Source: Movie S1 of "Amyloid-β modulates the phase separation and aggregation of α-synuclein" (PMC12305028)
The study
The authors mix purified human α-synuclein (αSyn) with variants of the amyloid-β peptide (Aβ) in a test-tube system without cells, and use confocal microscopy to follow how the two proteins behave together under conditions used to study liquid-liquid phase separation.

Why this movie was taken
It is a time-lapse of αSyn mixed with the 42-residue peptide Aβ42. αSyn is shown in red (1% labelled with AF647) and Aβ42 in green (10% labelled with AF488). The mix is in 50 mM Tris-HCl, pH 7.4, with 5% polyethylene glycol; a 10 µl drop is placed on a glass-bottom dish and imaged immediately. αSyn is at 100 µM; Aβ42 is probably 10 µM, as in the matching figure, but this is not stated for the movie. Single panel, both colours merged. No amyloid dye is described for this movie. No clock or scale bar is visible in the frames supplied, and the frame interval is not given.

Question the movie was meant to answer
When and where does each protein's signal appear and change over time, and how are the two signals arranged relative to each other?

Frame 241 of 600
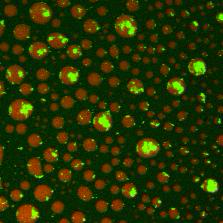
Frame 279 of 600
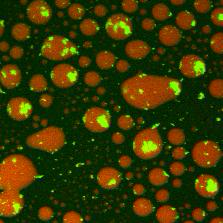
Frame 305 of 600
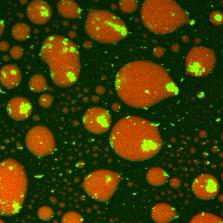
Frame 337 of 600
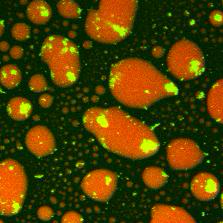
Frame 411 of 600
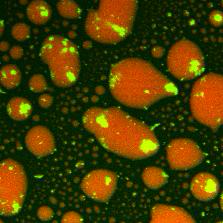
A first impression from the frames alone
Aβ42 sits preferentially on one side of αSyn droplets, as if the liquid were displaced toward the side where condensation began. Seen: in frames 245, 261, 295 and 599 most Aβ42 clumps and many single rim puncta lie toward the right of their droplet, and several pointed droplets taper rightward to a clump or punctum. The αSyn bulk therefore lies on the left, the side from which condensation swept in. Exceptions exist: puncta on the teardrop's left rim, the left clump of the elongated body and some centred clumps. Inference: if clumps are held by glass, a shared force, flow or gradient may displace the liquid. Candidates are evaporation-driven flow toward the drop edge, Marangoni or diffusiophoretic motion, or faster αSyn delivery from the side that condensed first. Random pinning would give no common direction. A channel offset could add a small constant shift but would not make the αSyn outline itself taper. The notes treat each taper singly and do not mention a shared direction.

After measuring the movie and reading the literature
Protein droplets creep sideways, leaving most clumps behind
In this movie 273 of 301 tracked α-synuclein droplets crept toward the side where condensation started, while the amyloid-β specks in them mostly lagged, so the brightest specks came to lie on the trailing side; what drives the creep was not tested.

What drives the motion could not be tested: there is no view of the drop rim, no tracer beads, no sealed drop and no Aβ-free movie. What can be said is geometric and kinematic.

The first reader saw Aβ42 on the right of most clump-bearing αSyn droplets. At frame 245 it lies right of centre in 33 of 33 scored droplets, out of 125 segmented, and at frame 261 in 34 of 37; a looser threshold gives 80/84 and 56/59. The colour channels are offset by about 0.6 px, against displacements of 3-5 px. The pattern concerns the brightest aggregates: among all tracked small puncta only 276 of 404 end on the right. It fades as droplets merge (11/15 at 295, 8/12 at 337), so late frames add little.

Tracking suggests why. Of 301 unmerged droplets 273 creep left, toward the side that condensed first, and their right edges retreat although they grow. Tracks without detected Aβ42 do the same (100/107), so visible aggregates are not needed for the motion. Specks are still before condensation, and once inside droplets they lag their host in 167 of 206 droplets, the offset growing from 0.0 to 1.1 px. They are not perfectly fixed: 39 droplets show no lag, and some clumps are carried several pixels. The tracked lag is smaller than the full offset of big clumps, so mergers or landing position may add to it. Drift ends near frame 335, when shapes freeze.

Both other movies show the drift (69/74 and 89/94). The one-sided Aβ42 is less secure there: sharp puncta lie right in a handful of droplets, but a looser measure found no bias.

That specks are held by glass, that left is the rim and that evaporation drives the drift are inferences. Edge-started αSyn condensation is captioned in earlier work. Protein/PEG condensates are known to swim along solute gradients, and adhesion pins them; in evaporating PEG/dextran drops compartments move inward, the opposite direction to that inferred here. Early out-of-focus clumps move right with the front (24/26), but later ones mostly do not (8/28), so a circulation is only a suggestion.

The source figures show right-sided puncta, but no passage I found mentions direction, drift or taper. The new part is modest: in this assay droplets drift, and clump position should not be read as the nucleation site without allowing for it.

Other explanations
1. Channel misregistration: about 0.6 px against 3-5 px, and red-only drift and skew. Small contributor; 2% as main cause.
2. Stage or field drift: whole-field green shift at most 0.15 px in x per interval. Under 2%.
3. One-sided growth without translation: predicts a fixed right edge, but right edges retreat about 1 px during growth. May contribute; 10% as main cause.
4. Random pinning and coalescence: fits the late loss of alignment, not a common direction of drift in three movies. 5%.
5. Clumps landing on right sides: moving out-of-focus green tracks that start at frames 160-200 go right in 24/26, but those starting at 200-220 only 5/13 and at 220-245 3/15 (32/54 overall; the later ones may include droplet-borne clumps). The within-track lag argues against it as sole cause; 10%, and it may supply part of the big-clump offset.
6. Drivers: return flow near glass, outward capillary flow, diffusiophoresis, interfacial-tension gradient. Not separable. Speed shows little relation to radius (r=0.17, 0.03, -0.25), though the largest droplets in S1 are slower (-0.049±0.016).

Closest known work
Nearest: PMC11082165 (opened by keyword): BSA/PEG condensates swim along solute gradients, and stay pinned on a stickier coating. Same: directed motion of protein/PEG droplets, opposed by adhesion. Differs: imposed or enzymatic gradients; no embedded aggregates.
PMC8160217 (opened by keyword): evaporating PEG/dextran drop, compartments nucleate at the rim and always move to the centre by Marangoni flow. Same: rim-started condensation, advancing front. Differs: here droplets on the glass move back toward the starting side. This contrary direction counts against simply importing its mechanism.
PMC9992821 (opened by keyword): same kind of assay, αSyn alone; Movie S1 captioned condensates forming at the edge of a drop. No drift in the passages read.
PMC10402192 (opened by keyword): condensates migrate up salt gradients by diffusiophoresis.
PMC12305028 (source, opened): same data, no directional analysis found.
PMC12395293: not opened, abstract opening only.
Left as new: αSyn droplets drifting toward the starting side in this assay, with lagging Aβ42 making the drift visible.

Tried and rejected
Whole-green centroid in S2/S3: no rightward bias; the sharp-punctum measure was chosen after seeing this, so it is weaker evidence. Background-only speck class in a check was empty, because smoothed red at specks exceeds the cut-off; speck stillness rests on pre-condensation specks, paired specks and field registration. Late frames as independent evidence: rejected. Two-layer circulation: lowered, since only clumps at frames 160-200 clearly move right (24/26; 8/28 later). Front timing in S2 is patchy (column arrival 117, 105, 133, 108, 137), so its left-to-right front is mainly by eye. Speed-radius law: none found. Physical speed from the Fig. 2 scale bar and panel times is roughly 10 nm/s, a by-eye estimate only.

